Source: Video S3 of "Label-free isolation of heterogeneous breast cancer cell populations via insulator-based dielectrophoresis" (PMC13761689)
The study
The authors built a continuous-flow PDMS channel (120 µm high) in which sheath flow focuses a cell suspension before it passes a constriction lined with insulating triangles. An AC voltage across the constriction makes a non-uniform electric field. Downstream the channel divides into a central outlet named "waste" and two side outlets named "CTC".

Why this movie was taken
It is the field-on recording (label "EF is ON") at the outlet region for a 1:1 mixture of two human breast cancer lines; a field-off recording is its counterpart. Green: MDA-MB-231 cells expressing LifeAct-GFP (mesenchymal-like). Red: MCF-7 cells expressing cytoplasmic mCherry (epithelial-like). No blood cells were added. The stated operating condition is 210 V RMS, 8 kHz, with sample flow 5 and sheath flow 10 µL/min. Single panel, 10× objective; in the paper's figures flow runs left to right. Two-channel frames were about 1.4 s apart (5 ms exposure); no clock is printed. Scale bar 100 µm.

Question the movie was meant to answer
With the field on, where do the green and red cells travel in the outlet region, and do the two types differ?

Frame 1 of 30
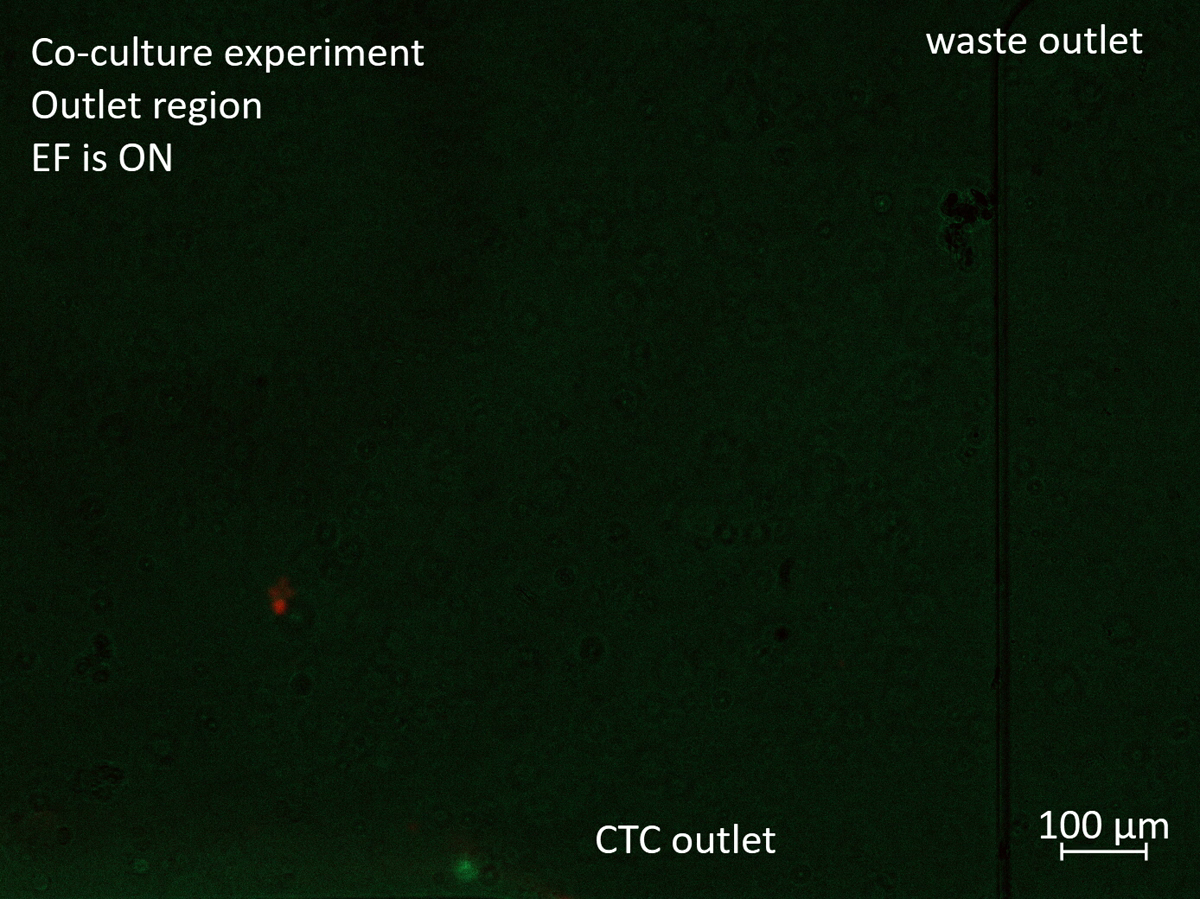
The system is a suspension of two breast cancer lines, carried by flow past an insulator constriction and into the outlets. In a non-uniform AC field, each cell polarises and feels a dielectrophoretic force that scales with its volume and depends on how its membrane and cytoplasm polarise relative to the medium. In other work at kilohertz frequencies, an intact membrane largely shields the cell interior, so membrane capacitance (set partly by folds and microvilli), size and viability govern the response. Mesenchymal-like MDA-MB-231 and epithelial-like MCF-7 cells could therefore deflect differently. The field acts mainly at the constriction upstream; here flow should simply carry cells along the paths they were given.

With the field on, one LifeAct-GFP MDA-MB-231 cell lies at the CTC outlet side. An mCherry-positive MCF-7 object sits upstream of the dividing wall, between the two outlets, its fate undecided. Its compact bright body with a dimmer, lobed neighbour is probably a small clump, plausible for a cohesive epithelial line, or a cell with a damaged partner. No labelled cell is evident near the waste outlet. Two objects cannot establish sorting, and a still frame cannot show whether either is moving or stuck to the channel.

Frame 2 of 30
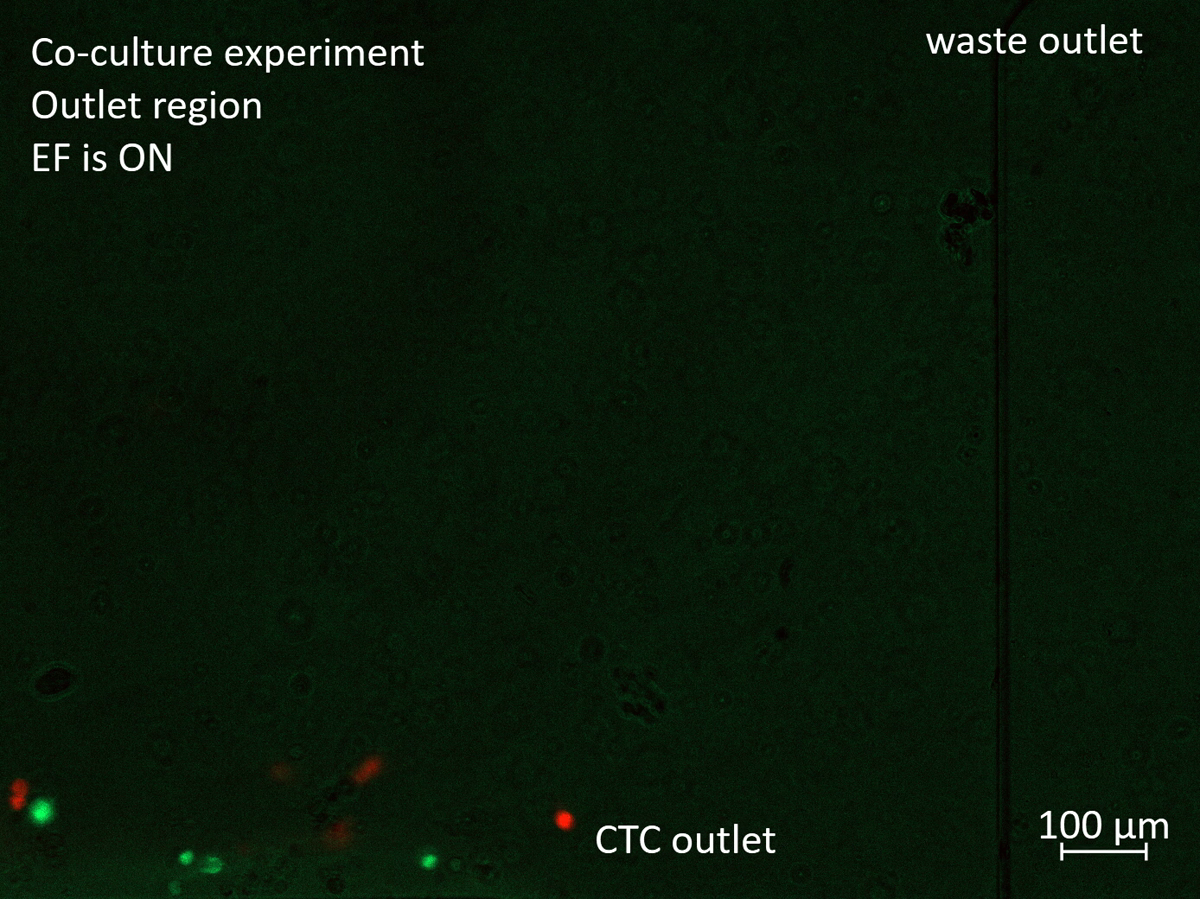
Flow has brought a fresh group of both cell types into view, and both are travelling on the CTC side. The MCF-7 object from the first frame has left its position, so it was probably carried by the stream rather than stuck. At these flow rates a cell could cross much of the field between frames, so individuals cannot be matched, including the LifeAct-GFP cell now near the earlier one's position.

MCF-7 and MDA-MB-231 cells share one band, and none is evident on the waste side. The MCF-7 cells lie slightly nearer the channel interior on average, but their lanes meet those of the MDA-MB-231 cells, so the lines are not clearly separated. The two labels appear to be recorded at different moments, since mCherry bodies cast no silhouette in the transmitted light taken with LifeAct-GFP; lanes can therefore be compared, but a neighbouring pair is not evidence of contact. Both lines were probably deflected similarly upstream: in the field-off recording of this same region, nearly all cells of both lines run along the waste side instead.

Paired and elongated MCF-7 bodies fit small clumps of this cohesive line. The smaller LifeAct-GFP bodies may be fragments or defocused cells.

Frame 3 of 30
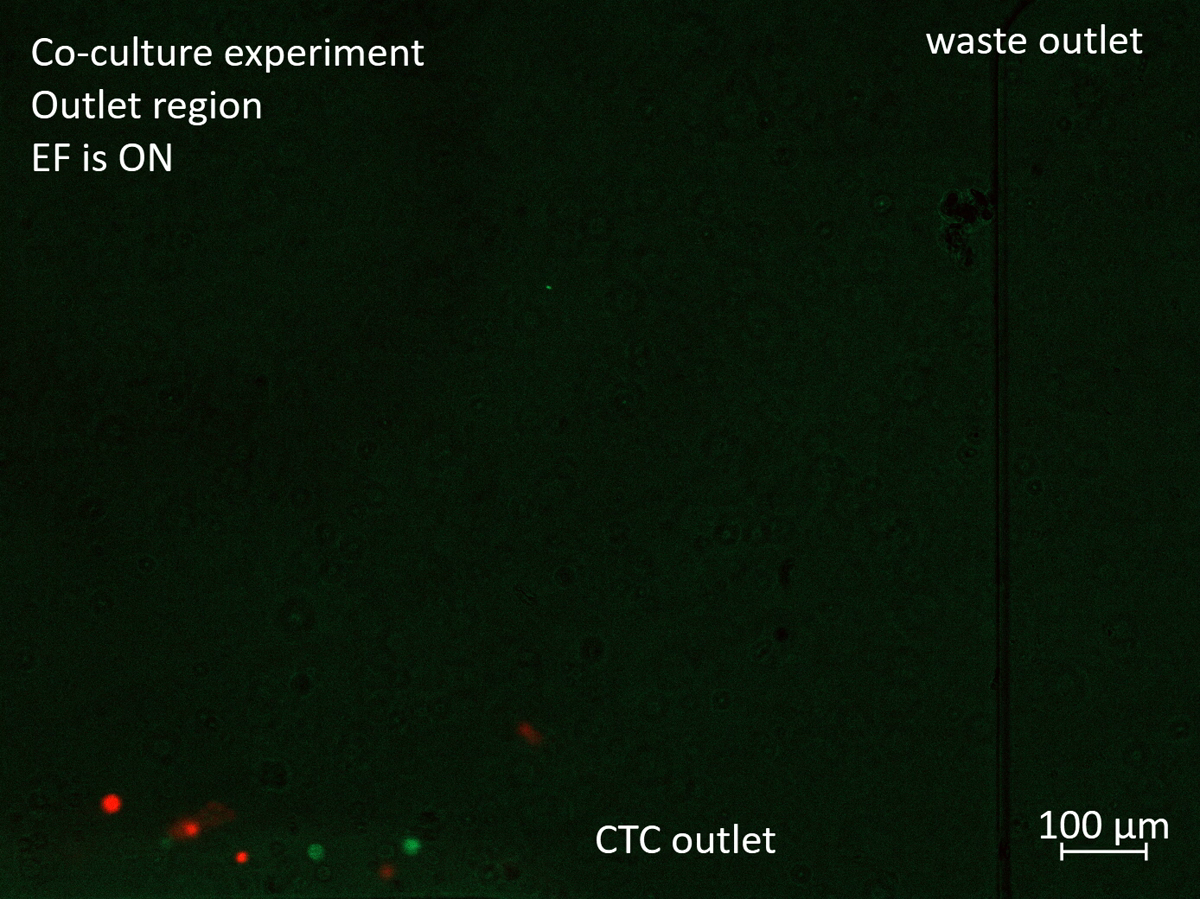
Flow has replaced the cells again, and the new MCF-7 and MDA-MB-231 cells occupy the same band on the CTC side. Two rounded LifeAct-GFP cells travel within the MCF-7 group, and one faint MCF-7 cell lies farther out than either. The interior bias of MCF-7 suggested earlier is therefore weak, although one elongated MCF-7 body does run nearer mid-channel. A shared path would fit similar dielectrophoretic deflection of both lines, but the starting stream position could also contribute.

The only LifeAct-GFP signal on the waste side is a speck far smaller than the cells, probably a fragment; dielectrophoretic force scales with volume, so debris should be deflected little.

MCF-7 bodies range from compact and bright to dim and diffuse. Some dim ones are probably out of focus in the 120 µm depth; the diffuse patch beside a brighter body could also be a damaged partner leaking cytoplasmic mCherry.

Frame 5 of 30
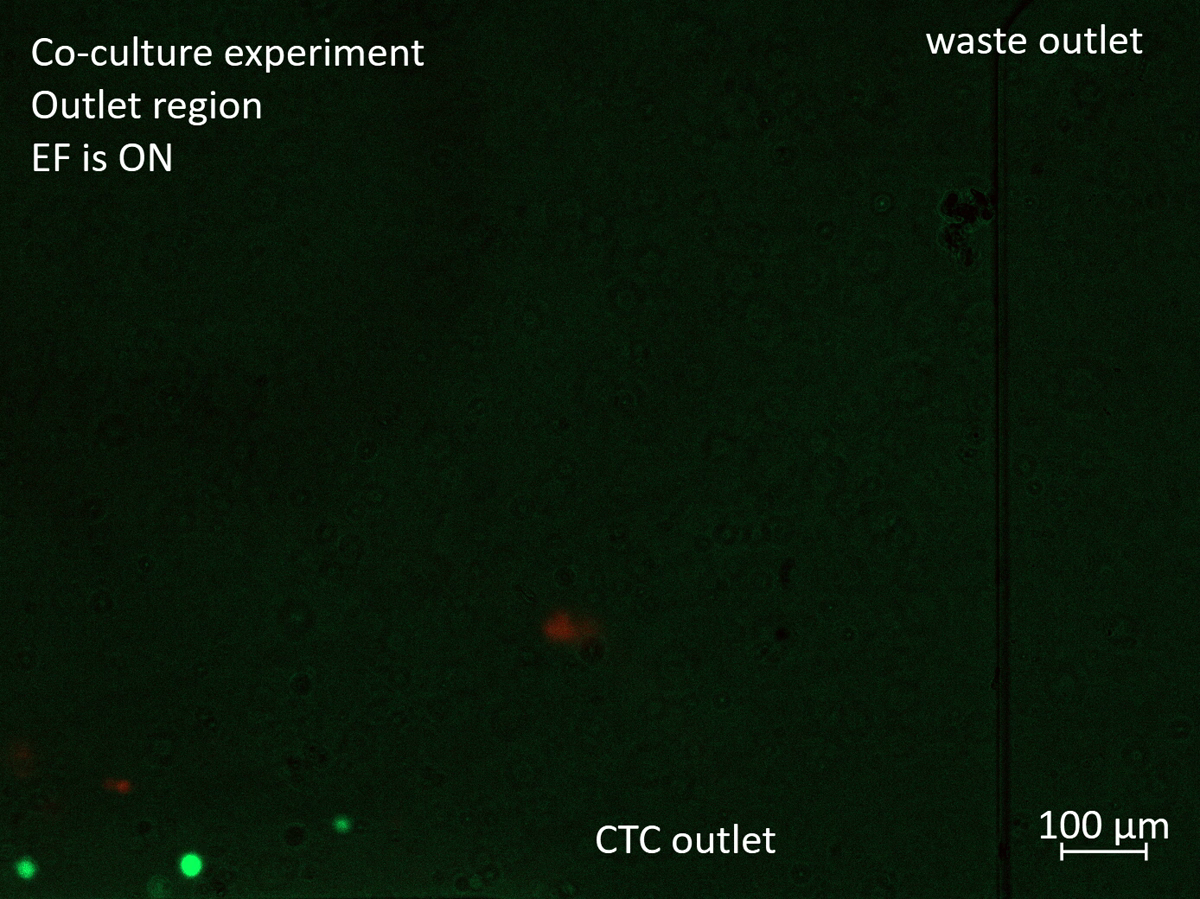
Flow keeps delivering both lines along the CTC side, but they now look partly offset. LifeAct-GFP MDA-MB-231 cells arrive as rounded bodies in the outermost band in both new frames, while MCF-7 signal lies closer to mid-channel, with one large diffuse body well inside the band. This revives the interior MCF-7 bias that I called weak at frame 3, though the numbers remain small.

The offset may follow cell state as much as cell type. The compact, bright MCF-7 cells at frame 3 ran near the MDA-MB-231 band, whereas the innermost MCF-7 bodies tend to be dim, lobed or elongated. An intact clump should generally be deflected more, since force grows with volume faster than drag does. Damaged cells, whose leaky membranes polarise differently, are thus a plausible guess. Different heights in the channel could also explain both blur and path. No labelled cell is evident on the waste side.

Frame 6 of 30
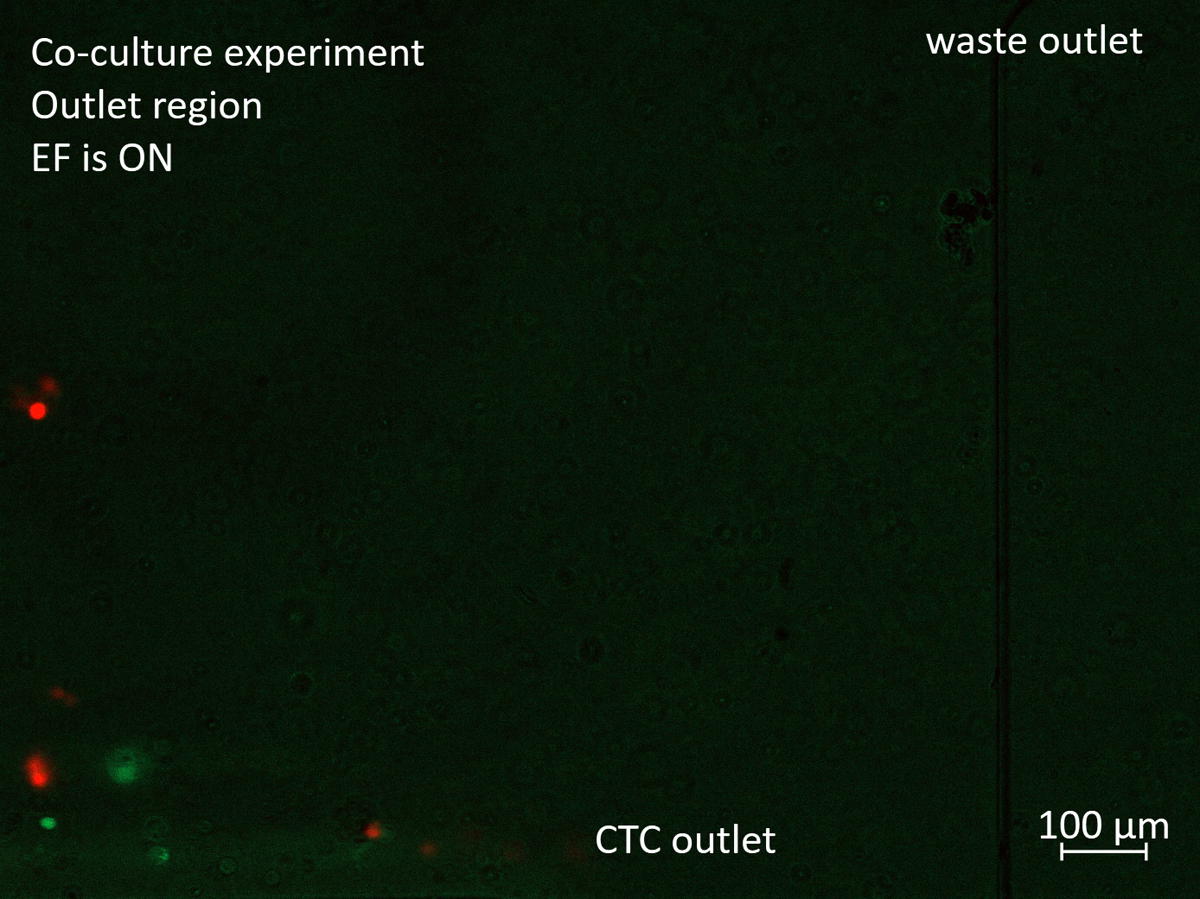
Flow brings in a new mixed group, and MCF-7 cells now spread across the stream rather than keeping to an inner lane. Some MCF-7 bodies, mostly small or faint, run toward the CTC outlet as far out as the MDA-MB-231 cells. A bright pair travels level with a large, diffuse LifeAct-GFP body, which is probably out of focus or swollen. One MCF-7 group lies much nearer mid-channel. The visible difference is therefore greater spread among MCF-7, with MDA-MB-231 confined to the outer band, rather than two separate streams.

The inner group contains a compact, bright MCF-7 cell beside dimmer lobes, much like the object in frame 1. This weakens my frame 5 idea that inner bodies are mainly dim, damaged cells, because this one has clearly kept its cytoplasmic mCherry. If it is a clump, its volume alone did not carry it outward; starting stream position or damaged partners could be responsible. No labelled cell is evident on the waste side.

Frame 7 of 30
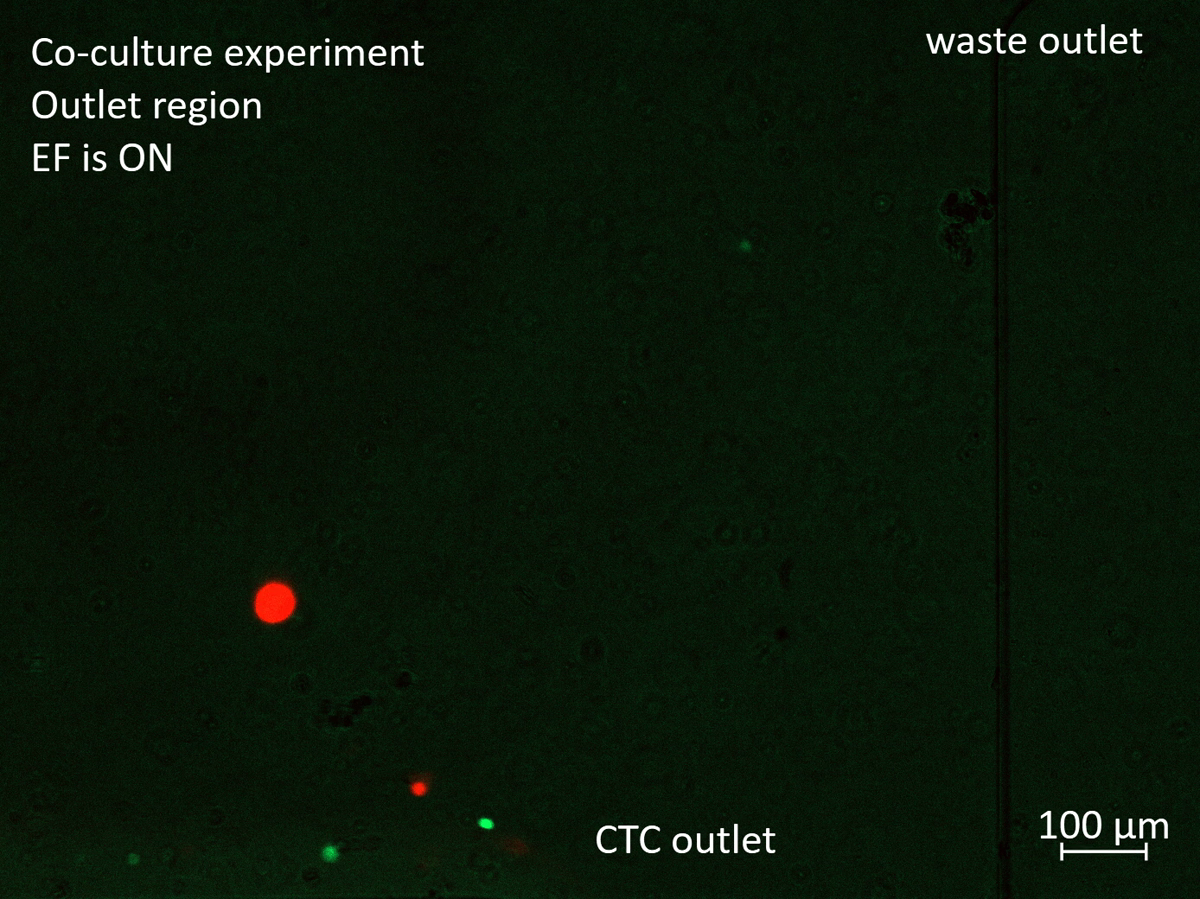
Flow delivers an unusually large mCherry-positive MCF-7 body, about 50 µm across against roughly 15 µm for the small bright MCF-7 cell farther out. Its smooth, evenly bright outline suggests a compact spheroid or swollen giant cell rather than a loose clump; a fluorescent droplet cannot be excluded.

For similar polarisability, field and exposure time, dielectrophoretic drift grows roughly with radius squared, so this body should be displaced far more than a single cell. Instead it runs inside the CTC band. Size alone therefore does not predict path here. Its starting stream position, a different polarisability, or its blocking much of the 120 µm channel depth could explain this.

Three LifeAct-GFP bodies keep to the outer band, supporting the MDA-MB-231 pattern. However, one dim LifeAct-GFP body, about 10 µm wide, now travels on the waste side. It is probably a small cell or fragment, so that side is not entirely free of labelled material.

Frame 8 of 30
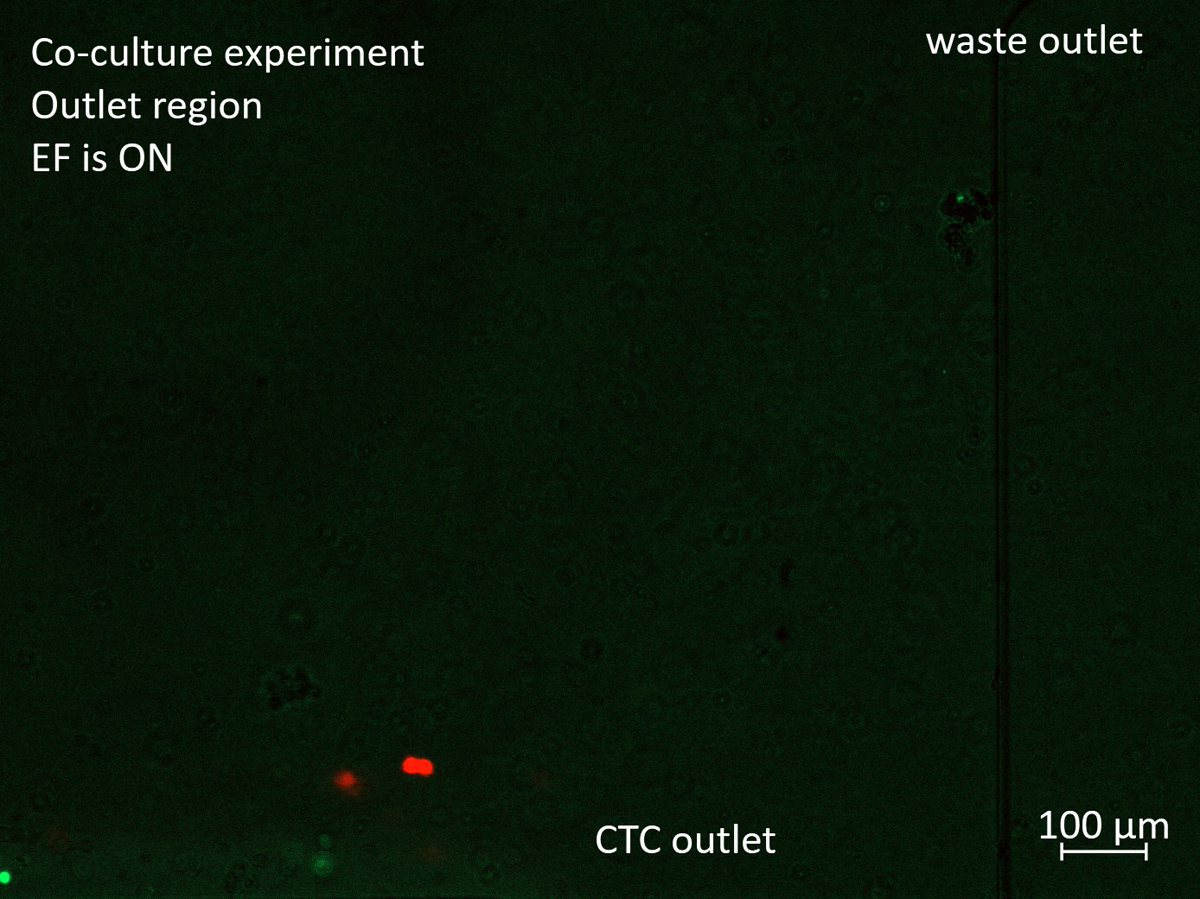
Flow carries the giant MCF-7 body out of view and brings in an intact MCF-7 doublet: two equally bright lobes, about 35 µm long together, joined at a narrow waist. Both lobes have kept their cytoplasmic mCherry, so neither looks leaky. They are probably two cells held by E-cadherin junctions, typical of this epithelial line, though a cell finishing division would look similar.

The doublet travels in nearly the same lane as the single MCF-7 cell of frame 7, so pairing did not obviously shift its path. A dimmer, smeared MCF-7 body runs slightly farther out, which again weakens my frame 5 link between dimness and an inner path. MDA-MB-231 cells still hold the outermost band, one bright and one dim and probably defocused.

The small waste-side body from frame 7 has gone. Only a LifeAct-GFP speck appears there now, on the stationary dark clump by the dividing wall; whether it is a newly caught fragment is unclear.

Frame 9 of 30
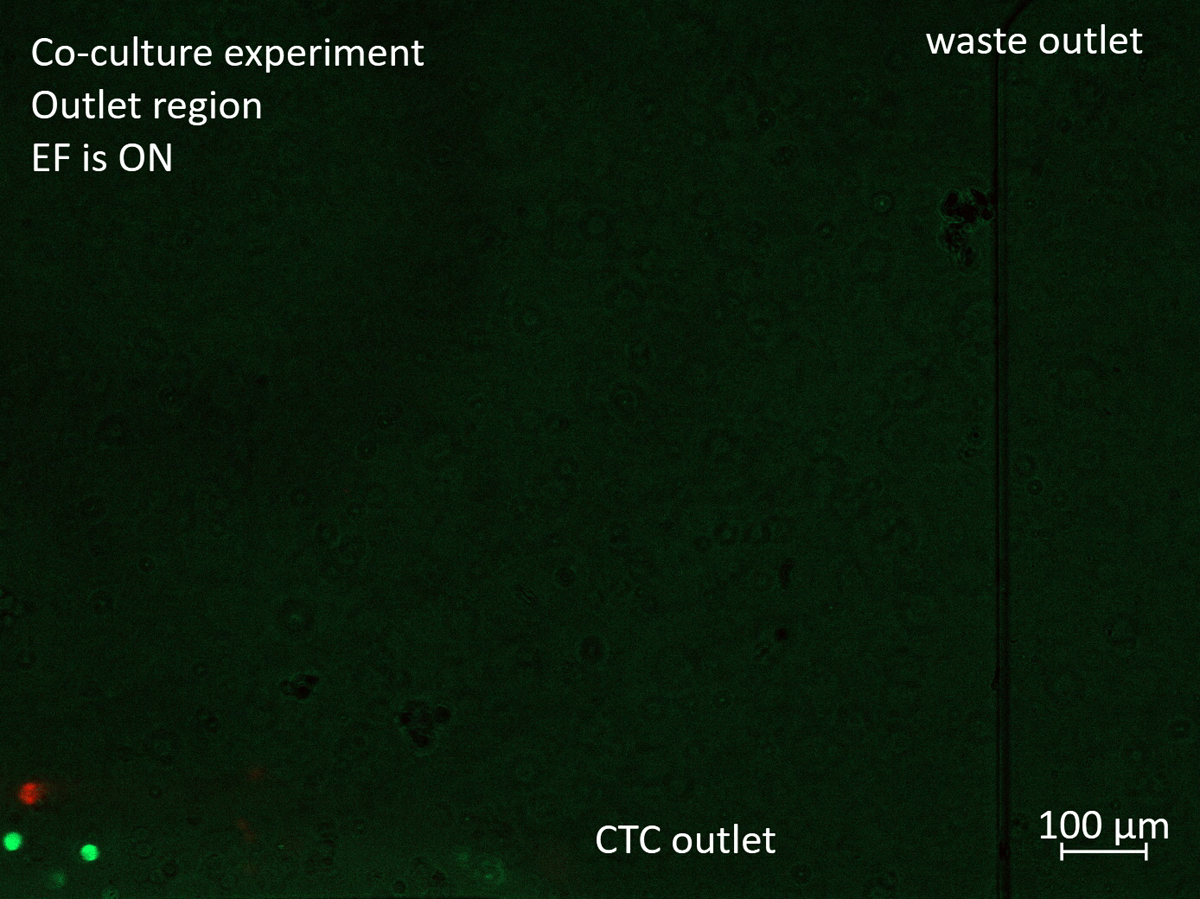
Flow brings in a new group, and the partial offset between the lines holds. Two bright, rounded MDA-MB-231 cells, each about 20 µm across, run in the outer band with a dimmer LifeAct-GFP body beyond them, while the one clear MCF-7 body travels roughly 50 to 70 µm closer to mid-channel. A very faint mCherry patch lies almost level with the MDA-MB-231 cells, so the lanes still overlap.

The MCF-7 body has uneven mCherry and a dim haze on its downstream side. It may be vacuolated or leaking cytoplasm, but a defocused partner would look similar.

Dark, lobed clumps without LifeAct-GFP also lie on the CTC side, inward of the labelled cells; two are now visible where one lay before, so they have probably drifted in. They are seen in transmitted light taken with the LifeAct-GFP image, at a different moment from mCherry, so absence of mCherry at the same spot does not make them unlabelled. Their clustered, round lobes fit MCF-7 clumps; dead cells or debris remain possible.

The LifeAct-GFP speck on the clump by the dividing wall has gone, so it was not stably caught. No labelled cell is evident on the waste side.

